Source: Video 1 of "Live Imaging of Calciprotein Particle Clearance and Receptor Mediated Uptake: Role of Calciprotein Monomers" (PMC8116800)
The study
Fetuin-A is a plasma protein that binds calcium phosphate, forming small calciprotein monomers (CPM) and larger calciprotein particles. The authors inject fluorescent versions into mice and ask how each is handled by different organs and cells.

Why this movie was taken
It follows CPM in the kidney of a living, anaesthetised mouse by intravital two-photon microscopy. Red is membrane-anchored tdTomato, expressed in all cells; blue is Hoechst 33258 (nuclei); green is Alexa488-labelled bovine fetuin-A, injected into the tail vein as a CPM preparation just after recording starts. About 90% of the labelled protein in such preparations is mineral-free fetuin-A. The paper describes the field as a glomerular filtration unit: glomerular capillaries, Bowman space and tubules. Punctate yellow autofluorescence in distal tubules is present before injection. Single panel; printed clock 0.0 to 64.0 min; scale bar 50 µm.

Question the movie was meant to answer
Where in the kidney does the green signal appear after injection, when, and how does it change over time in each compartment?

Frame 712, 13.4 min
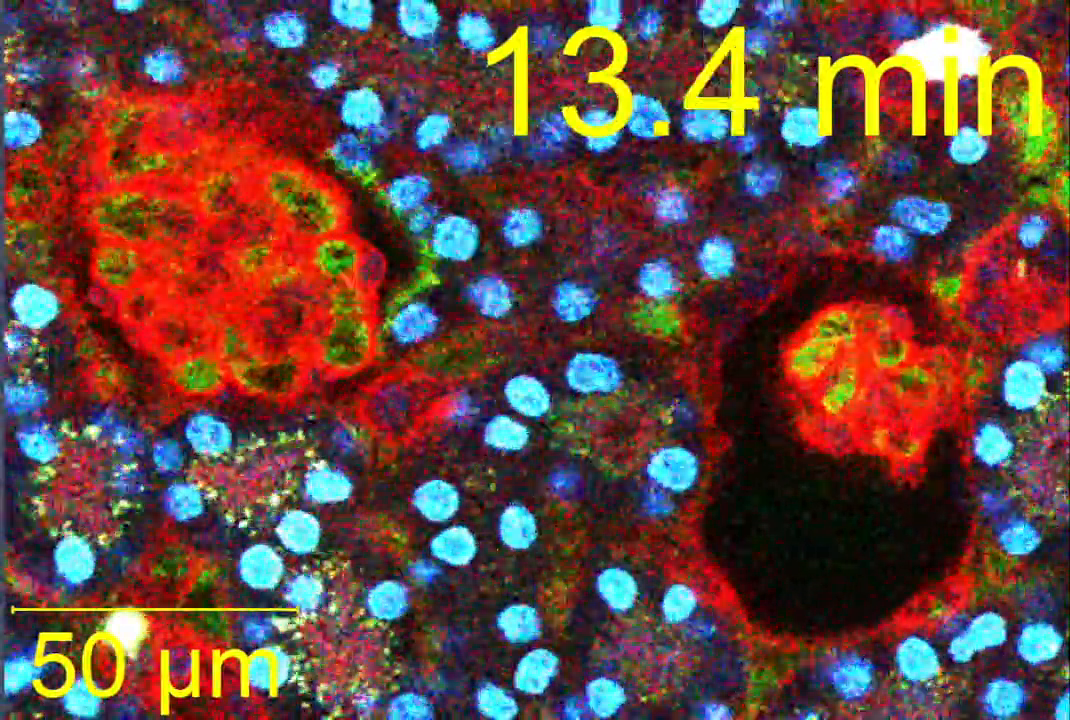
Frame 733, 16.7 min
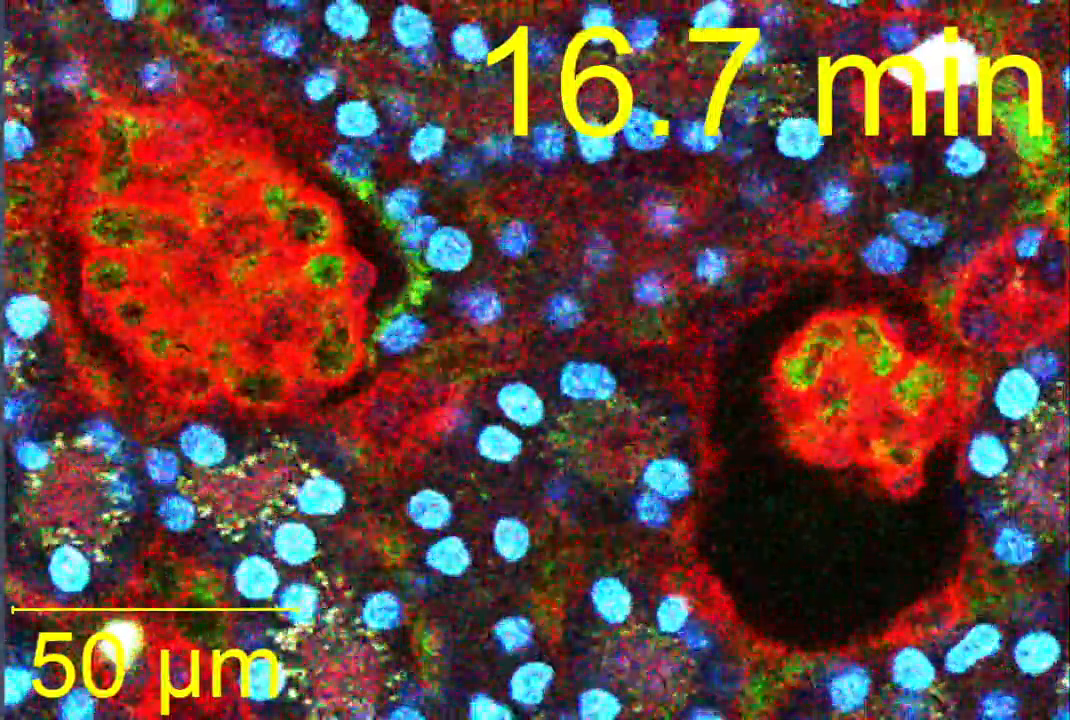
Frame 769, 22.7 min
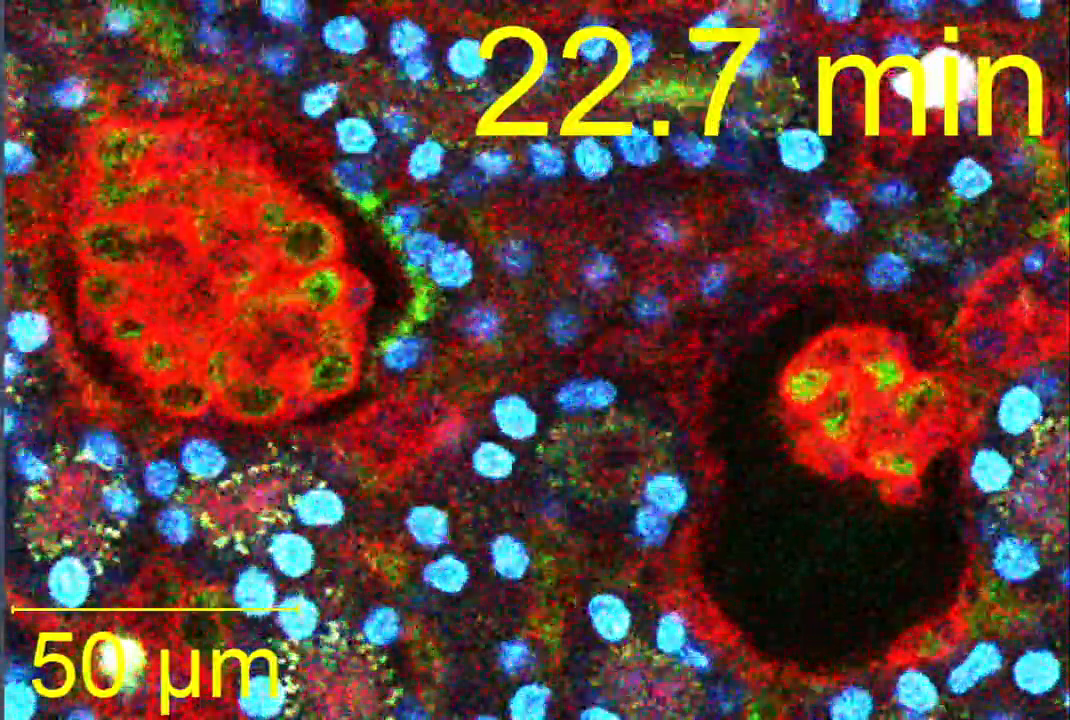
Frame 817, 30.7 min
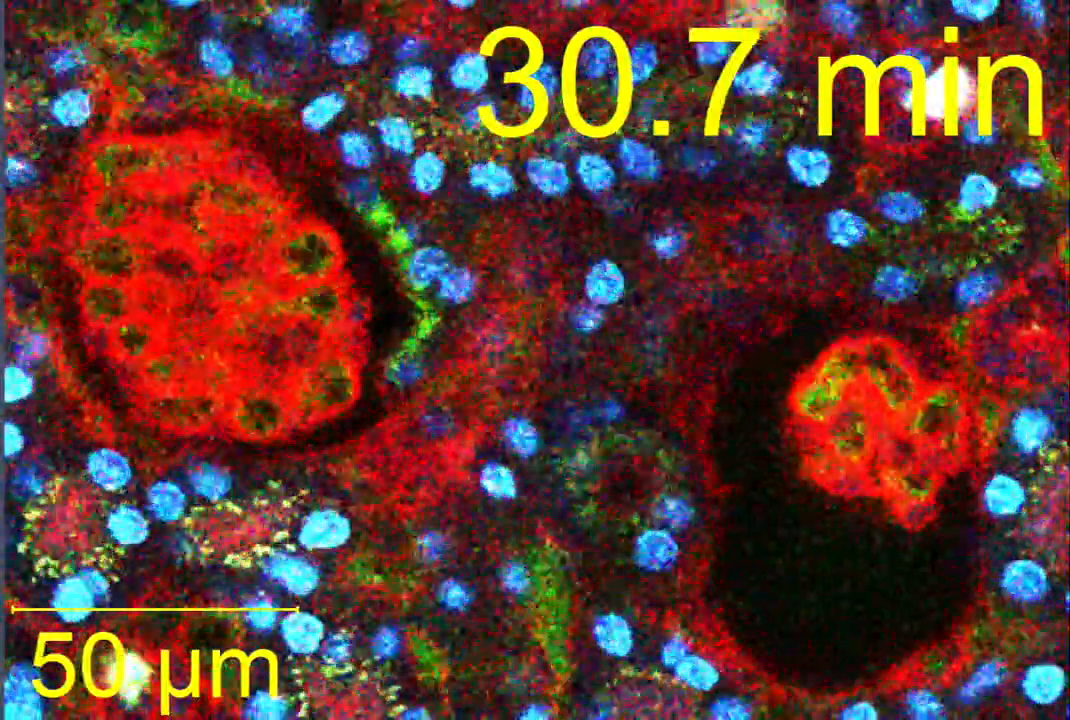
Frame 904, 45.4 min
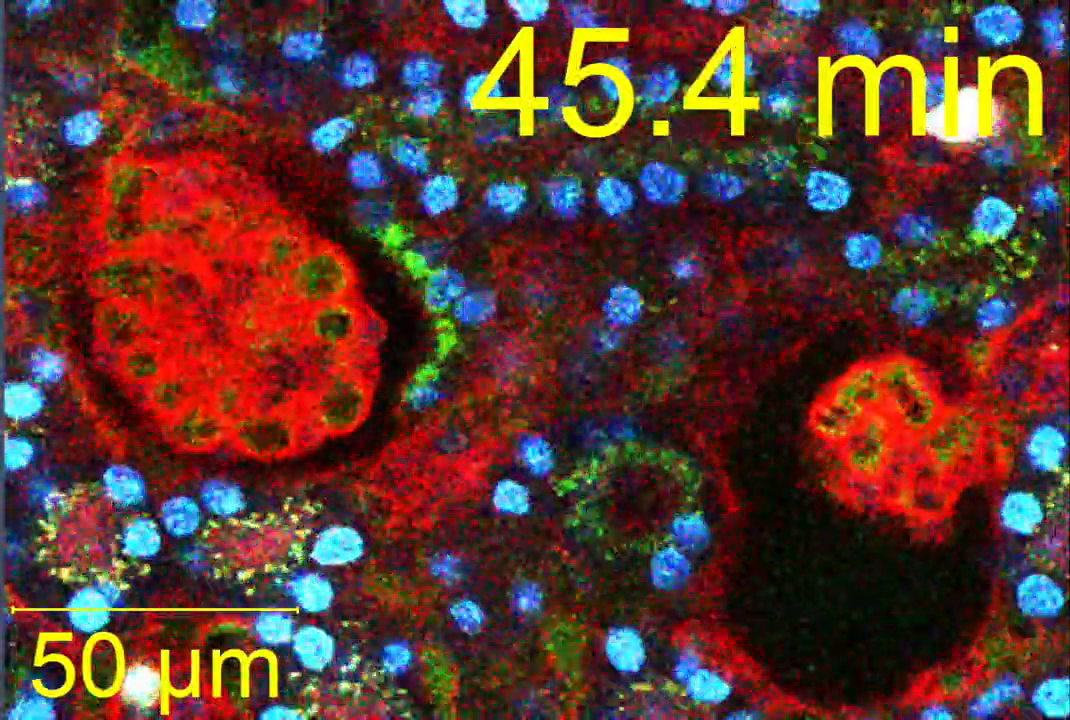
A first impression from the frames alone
A transient pulse of tracer in a tubule lumen long after the injected bolus. Seen: tracer rises on one side of the narrow lumen at 20.4 min, surrounds it at about 21.0-21.4 min and has largely gone by 22.4 min, with the tubule's own nuclei hardly moving. This is about 20 min after the plasma bolus, so first-pass delivery cannot explain it. Known: tubular flow fluctuates, and water reabsorption concentrates retained solutes. Inference: a brief fall in flow, a partial lumen collapse and reopening, or the release of protein-laden material upstream could each produce a concentrated plug. The same tubule later gains grains, so luminal exposure may precede uptake. A small out-of-plane shift remains possible because the wider field drifts.

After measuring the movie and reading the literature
Late, brief tracer pulse inside one kidney tubule
About 21 minutes after injection, the inner lining of one kidney tubule filled with labelled protein for about two minutes and then cleared, while a neighbouring tubule began to light up stretch by stretch; this fits slow, uneven flow of tubular fluid, although flow itself was not measured.

What is untested comes first: flow was not measured, there is no inert dye or depth series, and a link between the two tubules cannot be seen. The strong pulse was seen once, in 1 tubule of 1 animal, and 0 of 2 other movies repeat it.

The pulse itself is real. In the ring-shaped tubule, green rises on the lower side from 20.0 min, encircles the centre by 21.0 min, fills it at 22.0 min and is gone by 22.7 min. In the inner annulus it triples, 46 to 136, while a collar around the tubule stays at 37. Core red and blue do not rise. Nuclear images correlate at 0.95-0.97 through the pulse, but fall to 0.80 at the movie's true refocus, so a change of section is unlikely to make the green.

The first reading needs two corrections. At its peak the tracer forms a ring around a darker centre, so it lies mostly in the brush-border zone and reaches the centre late. And the membrane signal does change, at the end: core red falls from 83 to 52 in an abrupt step, four times larger than any other between 13.5 and 40 min outside this event, with no step in the collar. An opening lumen would do this. Against it, blue falls in the same step, a small nucleus fades, and the plane drifts slowly, so part may be depth. A weak second pulse at 24.4-27 min came with more central red, not less, which looks like narrowing.

The tubule above brightens in order, right to left: x = 755 at about 22 min, x = 655 at 22.5, x = 555 by 28-30, x = 405 after 31. This survives a strict mask of the clock digits, except at x = 605, where few clean pixels remain. The order suggests slow flow or a slow front of uptake; the data do not separate them.

A new plasma bolus is excluded. Uptake alone does not explain clearance within a minute. Upstream release of labelled fragments remains possible. Movie 2 shows slow filling of two stretches as the lumen disappears. Movie 3 shows lumens opening without a pulse, which speaks against a general rule.

The source paper shows this field at four times and plots only the Bowman space; Figures 2 and 3 were also viewed. The nearest opened papers report delayed downstream protein signal and a deliberate dye front, not this event.

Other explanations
1. Depth change bringing a tracer-rich segment into focus. For: slow drift, fading small nucleus, blue and red both step down at 22 min. Against: green rises two minutes before that step, nuclear correlation 0.95-0.97 versus 0.80 at a real refocus, collar flat, green returns to baseline. 0.18.
2. Lumen narrowing that moves labelled brush border into the centre, without a change of tracer. For: the weak second pulse has higher core red. Against for the main pulse: total green in the whole profile rises, including r = 28-45 px (63 -> 87), while core red does not. 0.05 for the main pulse.
3. Upstream release of labelled fragments or shed material. Known: delayed downstream signal after early-segment degradation of lactoglobulin (PMC9522658). Against: that signal is gradual. 0.1; not tested.
4. Receptor binding and uptake alone. Against: green is back at baseline within about 1 min, and the grain ring rises only after about 30 min. 0.04.
5. Systemic second bolus or gain change: Bowman space and distal controls flat. Below 0.02.
6. Autofluorescent or dying cell: no matching red or blue rise in the core. 0.02.

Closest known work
Nearest opened: PMC9522658 (passages read), intravital imaging of filtered lactoglobulin with delayed S2 and distal-lumen signal after S1 degradation. Same: late tubular signal after plasma has fallen. Differs: gradual, averaged, no brief pulse or lumen change in the passages read.
PMC8210690 (passages read): injected filtered dye front followed along the mouse proximal tubule for single-nephron filtration. Same: moving luminal front. Differs: deliberate 1 s bolus, first pass.
Not opened, abstracts or openings only: PMC10620968, PMC9113743, PMC2670312 (nephron flow or blood-flow oscillations); PMC13578819 (flow opening a collapsed vas deferens).
Left as new: one spontaneous pulse about 20 min after injection in one tubule, ending with an abrupt fall in central membrane signal, followed by a slow front in one neighbour. I found no such report among title and abstract searches.

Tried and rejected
Duplicate or spliced frames: none in the window. True refocus: not at the pulse. Global change: Bowman space and distal controls flat. Smooth drift as the sole cause of the red fall: rejected, the fall is an abrupt local step, but blue falls too, so a small depth change is not excluded. Clock text as the cause of the upper-tubule front: rejected at x = 755, 655, 555 and 405 with a strict mask; not rejected at x = 605. Whole-field search: the ring is the strongest tissue transient once clock digits and edge-of-window values are set aside; capillaries also flicker. Movies 2 and 3 gave no brief tubular pulse, but the search misses slow fills and its Movie 3 noise estimate failed. Automatic lumen centring failed during the pulse. My earlier wording that neighbouring Movie 3 openings support the account was too strong: they occurred without a pulse.

